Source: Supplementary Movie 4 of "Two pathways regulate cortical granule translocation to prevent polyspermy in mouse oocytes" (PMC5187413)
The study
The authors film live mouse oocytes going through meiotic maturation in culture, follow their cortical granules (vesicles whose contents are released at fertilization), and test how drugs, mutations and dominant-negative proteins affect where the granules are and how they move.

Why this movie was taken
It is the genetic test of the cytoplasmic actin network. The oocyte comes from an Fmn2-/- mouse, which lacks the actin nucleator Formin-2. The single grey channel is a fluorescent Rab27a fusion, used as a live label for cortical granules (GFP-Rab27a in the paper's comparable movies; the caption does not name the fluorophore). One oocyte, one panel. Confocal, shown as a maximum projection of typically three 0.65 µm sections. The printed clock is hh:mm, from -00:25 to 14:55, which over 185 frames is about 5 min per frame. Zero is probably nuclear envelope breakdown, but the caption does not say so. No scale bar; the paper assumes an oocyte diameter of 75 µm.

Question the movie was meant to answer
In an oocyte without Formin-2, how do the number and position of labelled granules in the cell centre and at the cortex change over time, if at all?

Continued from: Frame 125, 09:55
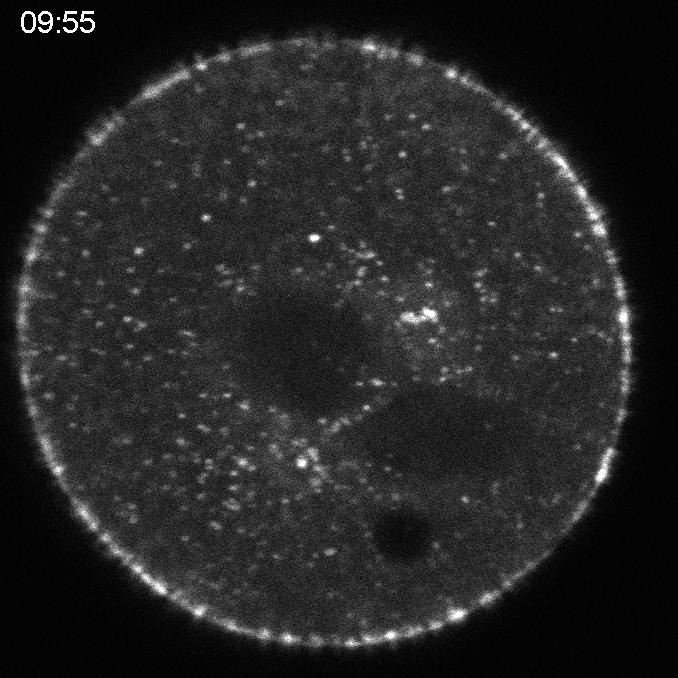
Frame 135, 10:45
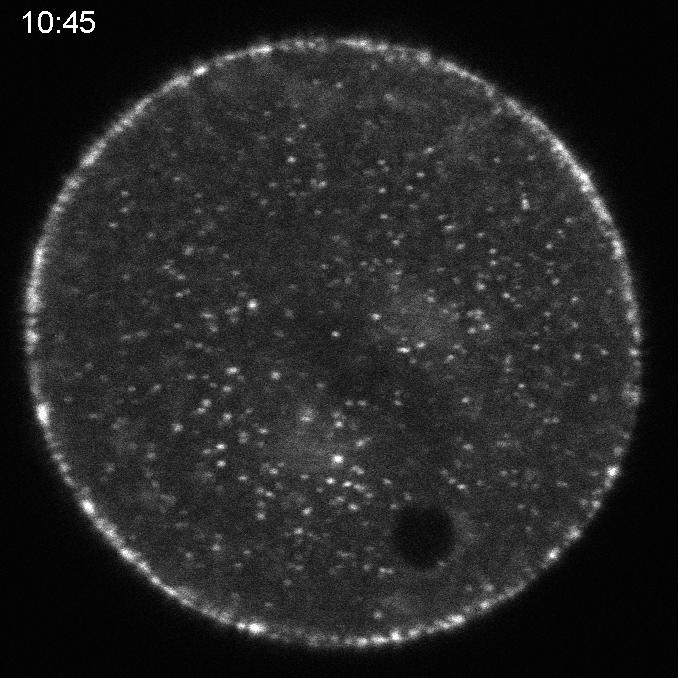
The oocyte has probably joined its two chromosome-bearing domains into one spindle deep in its cytoplasm. The granule-free lobes, which were approaching each other by 09:55, touch at 10:00 and form one elongated zone by 10:05, sharply bounded at 10:10 and about 29 µm long and 12 µm wide. From 10:20 a dark bar, like a chromosome plate, crosses its middle between the hazes. In oocytes depleted of Spire1 and Spire2, Formin-2's partners, two spindles formed without cytokinesis also fuse into a joined metaphase II spindle (PMC3128265). One spindle turning in and out of the section is the alternative, since chromosomes and microtubules are unlabelled.

The zone narrows and fades from 10:20, leaving a vague remnant by 10:45 as the inclusion's profile shrinks slightly, so a modest section shift is likely. The two hazes stay about 20 µm apart. No polar body forms.

Rab27a granules clump beside one haze at 10:05–10:10 and again at 10:30, then become mostly single and widely scattered by 10:45. The cortical gain seen at 09:55 is held, even when the inclusion returns to its larger profile at 10:05, and almost the whole rim is now bright. Some granules therefore probably do reach the cortex, yet many remain inside.

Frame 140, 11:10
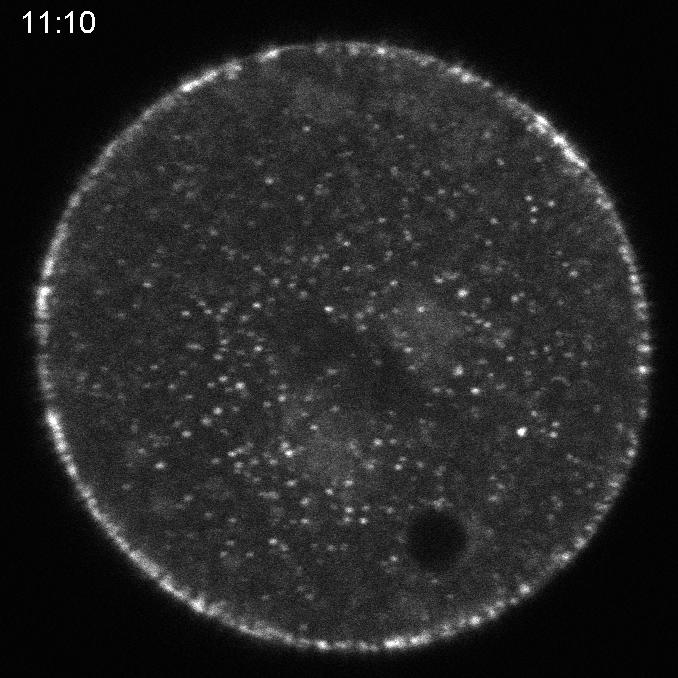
The oocyte still holds one elongated spindle-like structure deep in its cytoplasm, so the fading at 10:45 was not lasting disassembly. By 10:55 the granule-free zone is again broad and sharply bounded, about 30 µm long and 12 µm wide, with its earlier orientation. It blurs by 11:00 and is narrower by 11:10, when a few granules lie near its middle. The inclusion's profile is largest at 10:55, so much of this cycle is probably the section passing through a stable structure at different depths. No furrow or polar body forms.

Rab27a hazes persist on both flanks, about 20 µm apart. Granules cluster around the larger haze at 10:50–10:55 and partly at 11:00, then are mostly single by 11:10, again fitting weak, reversible association. Many still surround the central zone, while bright cortical patches persist between dimmer stretches without clear net gain. Eleven hours in, the interior remains uncleared, as expected if outward transport needs Formin-2-built actin.

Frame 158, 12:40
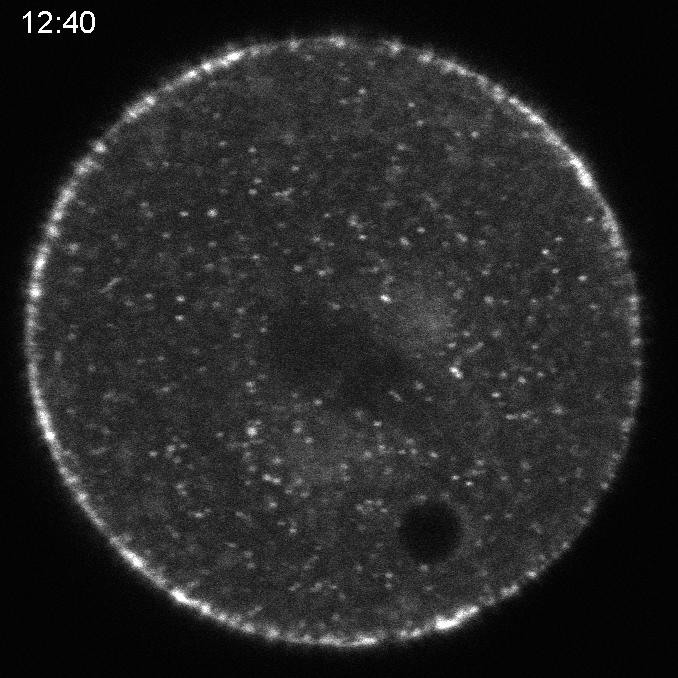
The oocyte is thinning its central granule population, and here the change lasts longer than the earlier clumping cycles. Granules beside the spindle-like zone, crowded until 11:25, become sparser by 11:55 and stay so through 12:40, leaving smaller, more evenly spread spots. The inclusion has almost the same profile at 11:10 and 12:40, so a section shift alone is unlikely. Spots in the central region fall by roughly a quarter, but those in the whole interior fall by only about a tenth and the cortical layer does not brighten further. Dispersal into the surrounding cytoplasm therefore fits better than delivery to the cortex.

Bright aggregates beside the hazes at 11:55 and 12:25 are mostly gone by 12:40. Several granules now appear as short streaks pointing in different directions; these may be granules moving during acquisition, or neighbours aligned by chance, so some motility may persist on microtubules or residual actin.

The elongated clear zone keeps its deep position and orientation, with no furrow or polar body, which fits failed spindle migration without Formin-2.

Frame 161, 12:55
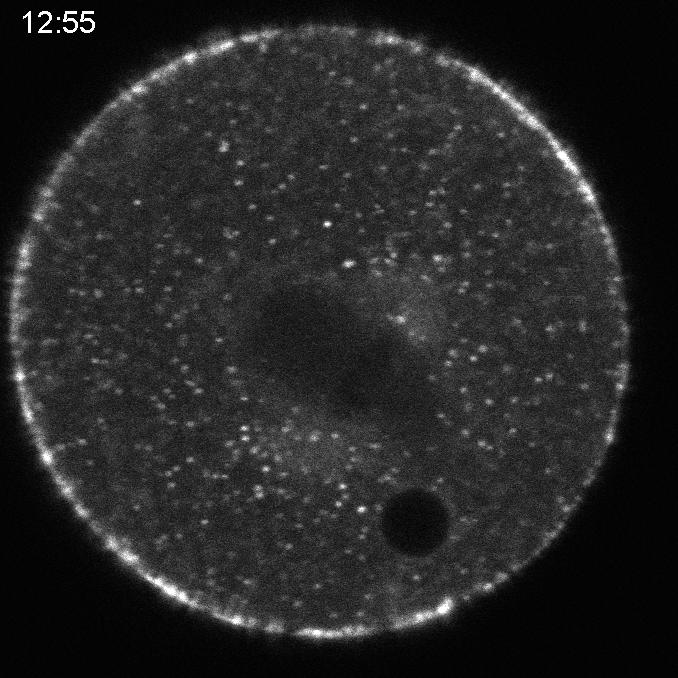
The oocyte still holds its spindle-like structure deep in the cytoplasm, and the central thinning seen by 12:40 does not continue over these 15 minutes. Rab27a granules are again denser beside the larger haze at 12:45, a few bright aggregates sit near both hazes through 12:50, and mostly single granules remain around them at 12:55. This fits continued weak association with slow mixing, so I would now be more cautious about calling the earlier decline clearance.

The granule-free zone sharpens to about 29 by 12 µm by 12:55 in its earlier orientation, while the inclusion's slightly larger profile suggests that a small section shift helps reveal it. A darker patch between the hazes at 12:50 could be chromosomes, but is unlabelled.

The cortical layer loses some of its beading on one flank and shows no clear net gain. The distinct streaks of 12:40 do not persist, consistent with brief movements or chance alignments rather than stable tracks. No furrow or polar body forms.

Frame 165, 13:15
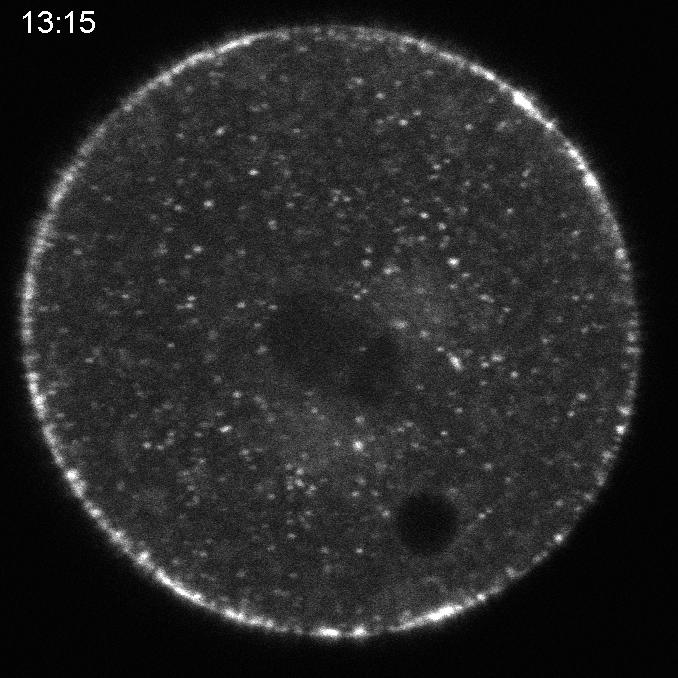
The oocyte's central granules still mix locally rather than clearing. Rab27a aggregates beside one haze brighten at 13:00–13:05, reduce to a few spots by 13:10 and are mostly replaced by scattered granules at 13:15. Crowding around the opposite haze also eases, again fitting weak, reversible association.

Some motility probably persists. Short streaks appear at 13:00, and at 13:10 a curved one about 4 µm long lies in the cytoplasm beyond a haze, gone five minutes later. It could be a granule caught moving along a filament, a short membrane tubule or adjacent granules; a residual track without Formin-2 is only a guess.

The spindle-like zone looks shorter. What might pass for a second lobe is a compact dark bar between the hazes, in the same place as the darker patch at 12:50, so it is more likely an aligned chromosome plate than half of a dividing spindle. The inclusion also shrinks, so a section shift may explain the shortening. The zone remains deep, with no furrow or polar body. One long bright cortical segment becomes concentrated into a compact patch, and the layer as a whole brightens by about 10%, which the section shift could also cause.

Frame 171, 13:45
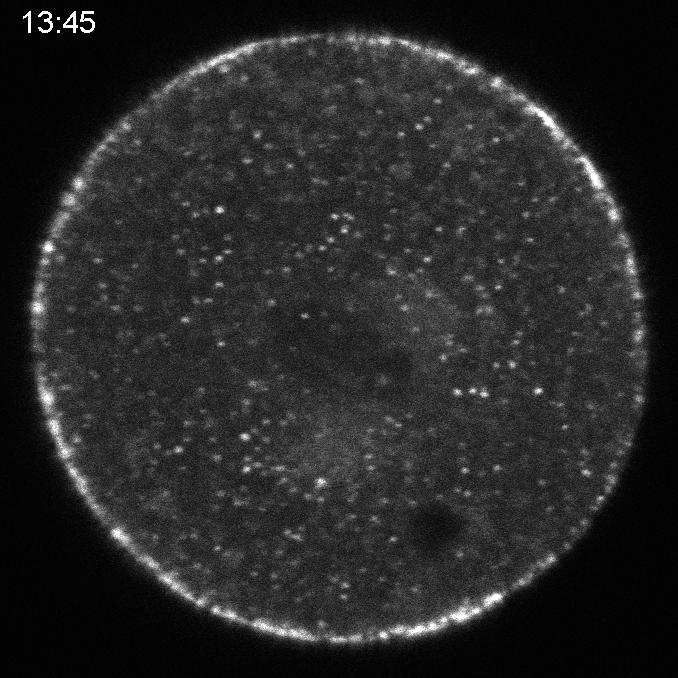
The oocyte keeps at least some interior granules almost immobile, which is what a cytoplasm without Formin-2-built actin tracks should produce. One bright Rab27a spot between the spindle-like zone and the cortex appears in every frame from 13:15 to 13:45. It shifts only about 1–2 µm, mostly with the whole cell, so it is probably the same granule or small aggregate, held by crowding or tethering. It is not alone: about a fifth of the brighter interior spots can be followed through these 30 minutes, far more than chance alignment gives. The rest move too far, fade or leave the section, so the streaks do not imply general motility and stillness is not universal.

Elsewhere, granules crowd both hazes until about 13:25, then thin beside them by 13:45, leaving many in the interior. The inclusion's changing profile shows section shifts that contribute to this and to the blurred, still deep clear zone. The hazes stay about 20 µm apart. The compact cortical patch spreads into separate segments, suggesting local redistribution without clear net gain. No polar body forms.

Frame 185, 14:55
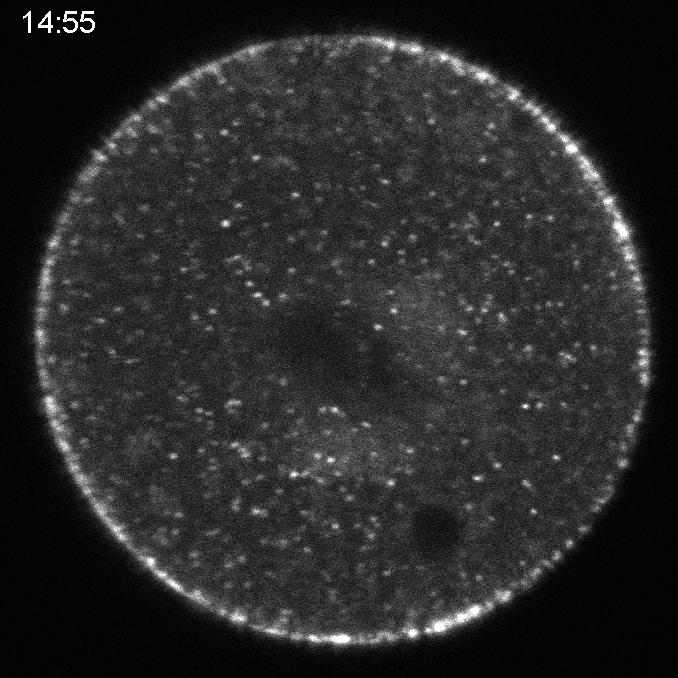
The oocyte ends the movie with granules still spread through its interior, so nearly 15 hours without Formin-2 have not produced sustained outward clearance. Since the start, the dense central clumps have loosened into scattered Rab27a granules, and countable interior spots in the section remain as numerous as at the beginning. The cortical layer has nevertheless become about 2.6 times brighter above the cytoplasm than at -00:25 and almost unbroken. Some granules probably reached the cortex by a Formin-2-independent route, although continued synthesis of label could add brightness. The cytoplasmic signal has not fallen, so fading of the label does not explain the eased central crowding.

Some granules remain confined: a bright spot beyond one haze recurs within about 2–3 µm of its 13:45 position through 14:55, although dimming and possible neighbours make its identity less certain. Other bright spots come and go near the clear zone, so the cytoplasm is not frozen.

Over this last hour the long bright cortical segment becomes more beaded, without clear net gain. The probable spindle's clear zone stays deep between persistent hazes, sharpening and blurring as the inclusion's profile changes with focus. No polar body has formed.

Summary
The oocyte stores cortical granules for release at fertilization. In normal oocytes, Formin-2 and Spire build the cytoplasmic actin along which myosin V carries vesicles outward. At -00:25, Rab27a granules were clumped around the intact nucleus, scattered through the cytoplasm and spread in a patchy band beneath the plasma membrane. The nucleolus vanished by 00:05, and granules had invaded the former nucleus by 01:00. A granule-free zone, probably the spindle, opened from 01:40 and stayed deep. A dark bar, probably the chromosome plate, crossed it from about 06:20 to 08:15. By 08:30 it had given way to two lobes, which lay about 26 µm apart at 08:45; the cell flattened at 08:35 and was round again by about 09:30, without a polar body. Two granule-free domains then enlarged, approached each other and merged at 10:00–10:05 into one spindle-like zone, again crossed by a dark bar to the end. This fits anaphase I without cytokinesis followed by a joined metaphase II spindle, as described after loss of Formin-2's Spire partners (PMC3128265). Throughout, granules clumped and loosened beside the spindle. The cortical layer brightened at 01:00–03:00 and again at 09:45–09:55, but granules still filled the interior at 14:55.

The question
The movie answers this for one oocyte. Without Formin-2, the interior does not empty: countable spots in the section rise from about 300 to 450 by 01:00, fall to about 300 by 05:00–07:00, and are 310–380 at the end. They change place, from clumps around the nucleus to a crowd beside the spindle, then to a more even scatter. The cortex does gain label: its brightness above the cytoplasm first drops by a third, doubles by 02:55, stays level until 09:45, steps up by about 30% by 09:55, and ends about 2.6 times its starting value. In the study's control oocyte, interior spots fall by about 60% by 03:00 and the cortex brightens nearly threefold over the same hours; in its cytochalasin-treated oocyte, the interior stays full and the cortex gains almost nothing. Loss of Formin-2 therefore slows cortical loading and prevents clearance rather than abolishing delivery. Thin sections, section shifts, continued synthesis of label and one oocyte per condition limit these numbers.

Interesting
1. The cortical layer shows no obvious granule-free gap at 14:55, whereas the control oocyte has one over its cortical spindle by about 09:20. The deep spindle may fail to induce it. I am moderately sure, because one section could miss a gap. Full-volume imaging with labelled chromosomes, then moving the spindle to the cortex, would test this.

2. The oocyte seems to pass through anaphase I without dividing and then to join two spindles. The order of events (plate lost, lobes separating, cortex contracting, domains merging, plate again) makes me fairly confident, but chromosomes and microtubules are unlabelled and one spindle turning through the section could mimic part of it. Imaging labelled chromosomes and tubulin with securin degradation would settle it.

3. Two Rab27a hazes persist about 20 µm apart, on either side of the dark bar and so beside the spindle equator rather than its poles. They may be small vesicles or other membranes held there. I am confident of their position, but not of their identity. Labelling microtubules, Rab11a and ER, with brief nocodazole treatment, would test this.

